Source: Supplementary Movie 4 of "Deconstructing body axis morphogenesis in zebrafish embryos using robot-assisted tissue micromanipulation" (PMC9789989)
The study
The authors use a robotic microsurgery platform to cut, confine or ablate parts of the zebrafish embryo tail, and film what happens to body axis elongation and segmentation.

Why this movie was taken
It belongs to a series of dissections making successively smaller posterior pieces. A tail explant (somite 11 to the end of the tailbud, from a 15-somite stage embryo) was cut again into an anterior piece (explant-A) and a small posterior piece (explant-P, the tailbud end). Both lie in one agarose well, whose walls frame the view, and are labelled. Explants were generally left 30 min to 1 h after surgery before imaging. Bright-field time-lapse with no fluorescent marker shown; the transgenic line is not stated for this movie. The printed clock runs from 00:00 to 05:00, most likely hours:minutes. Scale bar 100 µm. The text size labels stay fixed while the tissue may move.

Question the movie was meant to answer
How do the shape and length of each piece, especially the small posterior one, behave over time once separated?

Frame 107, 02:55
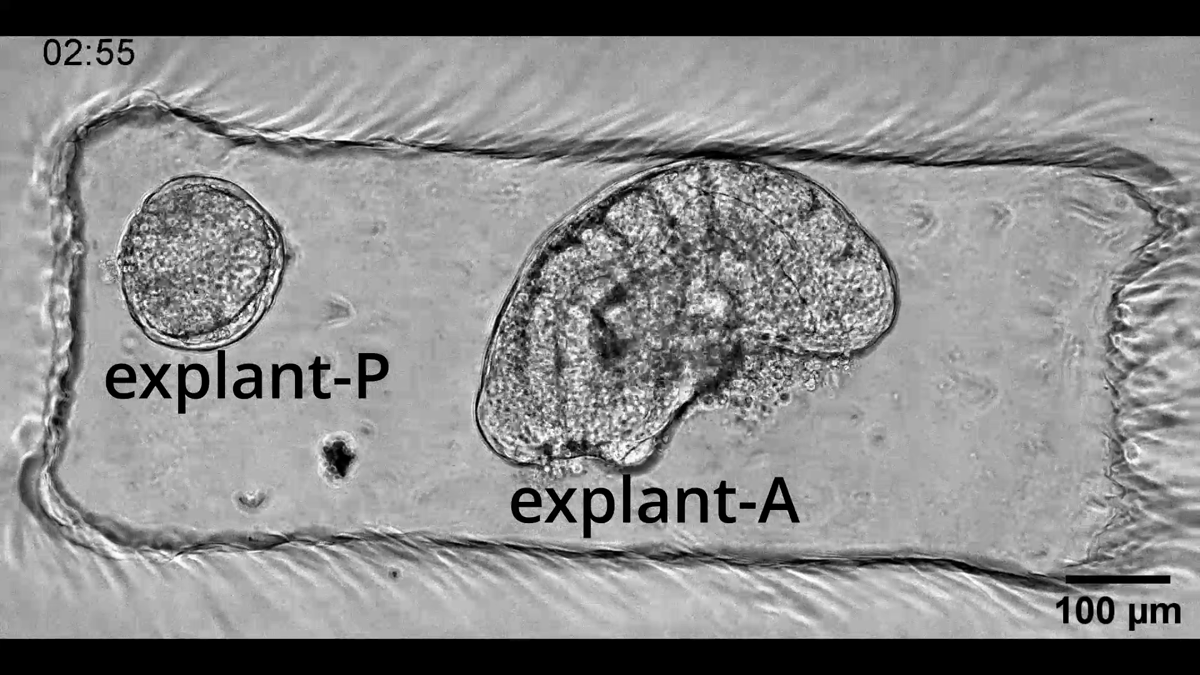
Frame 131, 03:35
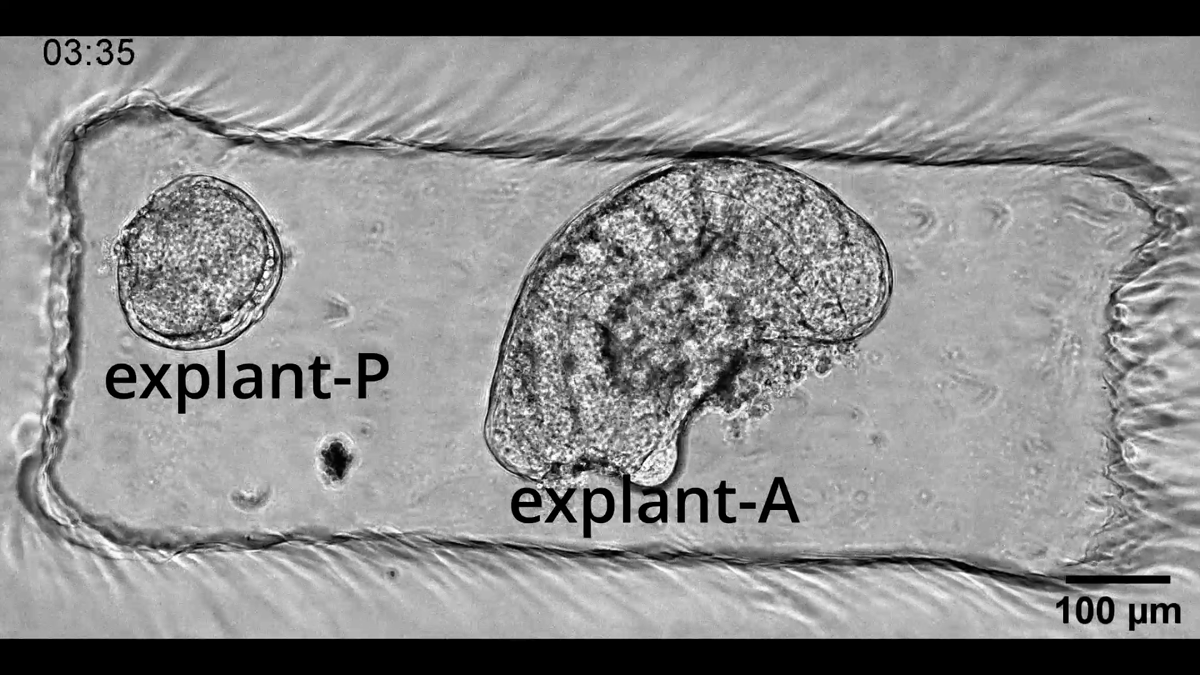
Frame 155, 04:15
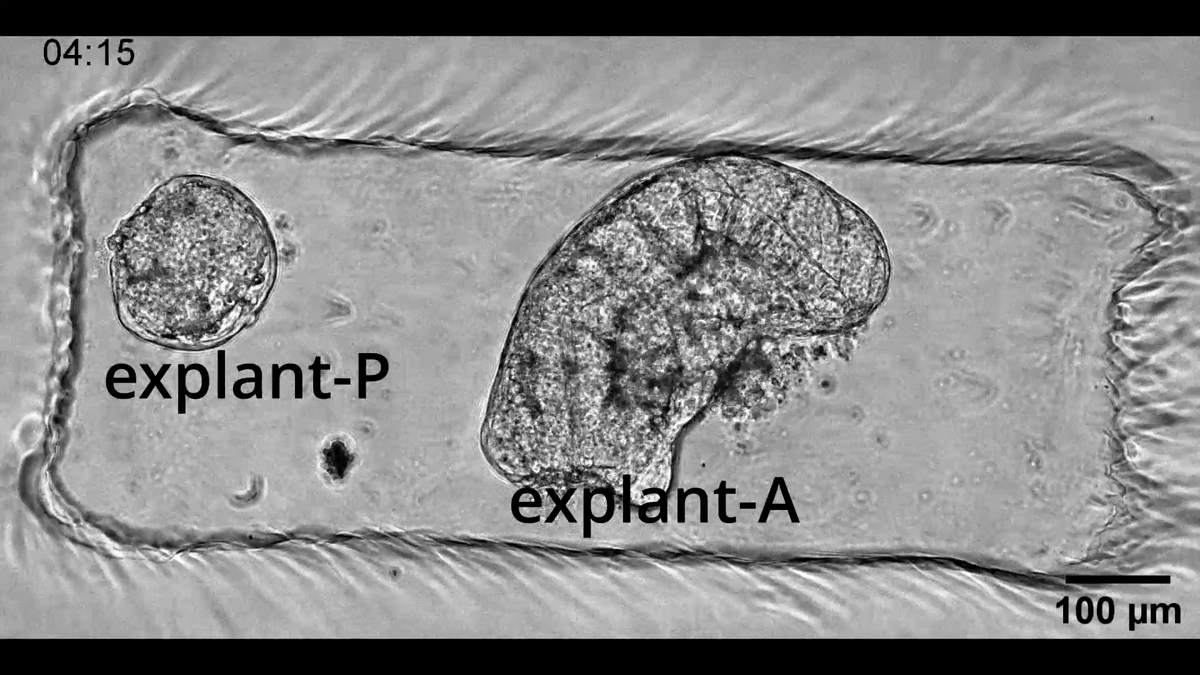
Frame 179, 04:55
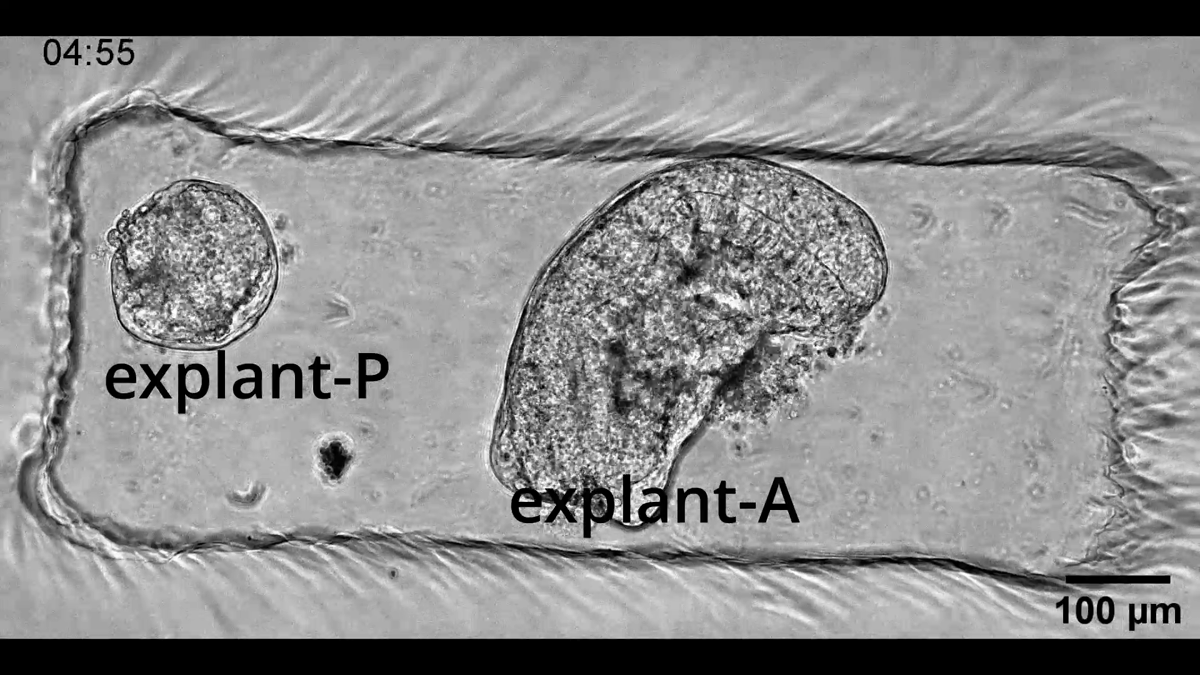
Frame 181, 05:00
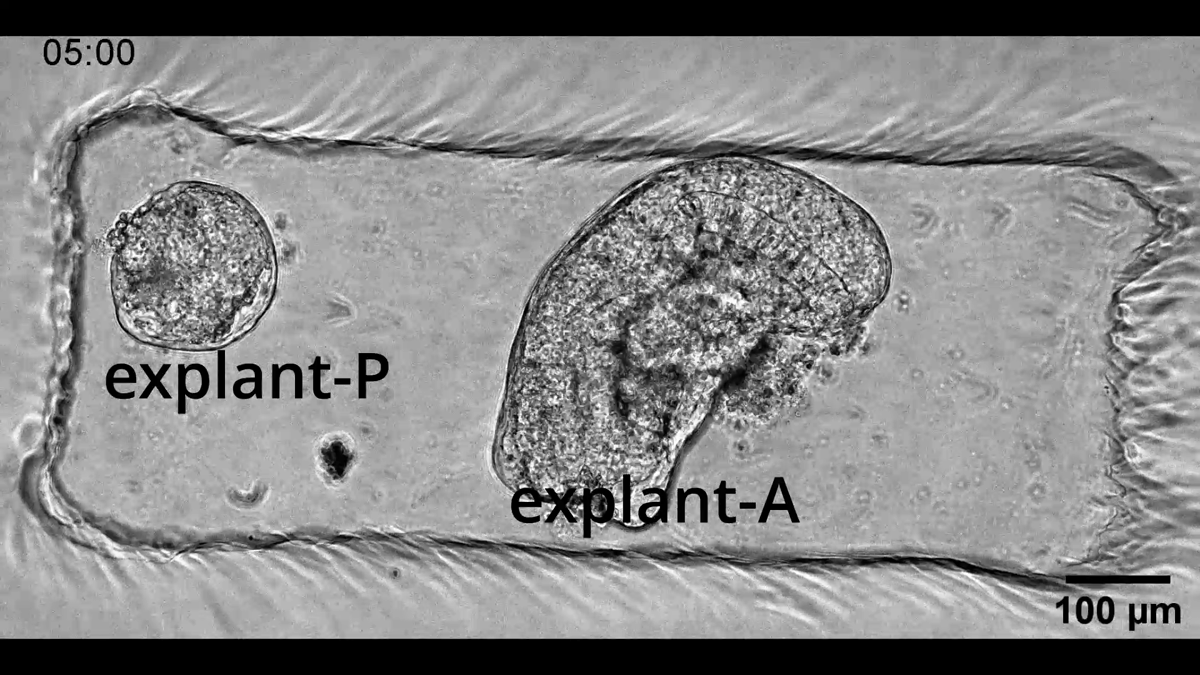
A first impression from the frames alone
A translucent lobe grows from the cut end and becomes a tapered fin-fold-like flap. Seen: a smooth clear lobe appears at about 02:30-02:40, rounds into a necked knob by 03:35, then becomes a tapered flap that continues as a clear-edged band along the concave margin. It is the largest directional outgrowth in the movie, yet lies outside the segmented axis. Known: median fin folds begin at about this age as epidermal sheets lift along the midline. Inference: ventral fin-fold formation may not need the tailbud end attached. The knob-to-flap change argues against a simple blister, but wound epidermis or tissue squeezed out by contraction remains possible.

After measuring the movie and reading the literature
Clear lobe grows beside a tail cut
In one filmed piece of fish embryo tail whose tip had been cut off, a clear lobe grew on the belly side next to the cut, most likely the start of the normal fin fold, though a blister or squeezed-out tissue at the healing wound is not excluded.

No marker, contraction block or repeat of this cut exists in the films, so what the lobe is made of and why it grows are untested. What follows rests on one explant.

In that explant, the anterior piece of a tail whose end was cut away, a clear lobe grows at the concave, yolk-facing corner beside the posterior cut and later runs as a clear band along the margin. This is real: focus is flat through onset and the stage jumps fall at other times. It begins as a thin sliver at about 01:55-02:10, earlier than first noted, and is about 40 pixels (38 µm) wide by 03:30-03:40, read by eye; automatic area measurement failed. The printed label hides the tip after about frame 120, so the change from knob to flap is only partly seen.

The most likely reading is the normal ventral fin fold and the clear space under it, bulging at a free end (about 0.55). The uncut explant in Movie 1 forms a clear web in the same place by 01:10, and the embedded explant in Movie 3 shows a nucleus-poor space under a thin row of nuclei. Published work starts the fold between 18 and 24 somites. Counting figures, 3 of 4 pieces lacking the tailbud end show some clear or pale ventral structure: this movie, Supp. Fig. 11 explant-A and Supp. Fig. 16a at 7 h.

Several results go against it. Explant-A in Fig. 3b has only a small corner peak over 5 h. The Fig. 5a specimen, apparently the one in Supp. Fig. 16a, has its early fold dorsally and terminally, with no obvious ventral flap at 3-5 h, whereas the Movie 4 piece shows no evident dorsal fold. Onset is later than in Movie 1, though ages are not matched. Clear blebs are present at both cut ends of the Fig. 5a specimen at the start, and a ring-like knob grows beside the anterior cut in 2 of 2 explant-P panels. A wound blister (0.27) or squeezed-out tissue (0.15) therefore stays open, helped by cell-like outlines inside the lobe.

The source paper shows related clear folds in its panels, but I found no discussion of them in the passages, captions and review file searched. The nearest opened paper, PMC5773182, describes fold formation in whole embryos. What remains new is one time-lapse case, not evidence that the fold is independent of the tailbud. A p63 or nuclear label, dextran, and cuts at several levels would decide.

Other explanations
1. Fluid- or matrix-filled skin blister at the healing corner: 0.27. For: round necked knob; a ring-like knob also grows at the ventral corner of the ANTERIOR cut of explant-P in 2 of 2 figure panels (Fig. 3b and Supp. Fig. 11, possibly one specimen); blebs at both cut ends at t = 0 in Fig. 5a. Against: in Movie 4 it continues as a band along the uncut-looking concave margin; Movie 1 forms a clear layer there with no posterior cut. Early fold and blister cannot be told apart in bright field. Test needed and not possible here: dextran or fras1/laminin label.
2. Mesenchyme, gut or yolk-side cells squeezed out as the wound closes: 0.15. For: the cut face turns concave while the lobe rounds (frames 93-134); cell-like outlines inside. Against: the first sliver lies along the margin, not on the debris-bearing face; smooth outer edge. Test needed: nuclear label, blebbistatin.
3. Focus, stage jump or contrast artefact: 0.03. Focus flat, jumps at other times.

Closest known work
PMC5773182 (opened, passages) is the nearest: the median fin fold forms dorsally and ventrally between the 18- and 24-somite stages, with the more dramatic change ventrally. Same place and approximate age; it used whole embryos, markers and mutants, with no cut. PMC9789989 (source, passages and figures opened): clear folds visible in tailbud-removed pieces, not discussed. PMC7734333 (opened, passages): fold appears at about 22 hpf; later BMP control; no explants. PMC6063364 (opened, passages): tail and half-PSM explants segment; no fold in the passages seen. PMC2855323, PMC11829759, PMC8327291: openings only, not read; fin blister mutants, and tailbud or notochord ablation. Left as new: only a time-lapse, in one explant, of a clear ventral lobe beside a posterior cut. My searches found no paper describing it, judged from titles and openings.

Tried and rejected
Texture-based lobe area and outline segmentation failed and are not used. Automatic clear-run widths were erratic; only the kymograph images and eye readings are used. Start time 02:30 revised to about 01:55-02:10. The argument that a knob-to-flap change rules out a blister is rejected: the label hides part of it, and bright field cannot separate the two. The title's 'fin fold without the tail tip' in my first version was too wide for one explant and is withdrawn. Opposite orientation judged unlikely. Movies 6 and 7 not opened (reporter signal; surgery demonstration).

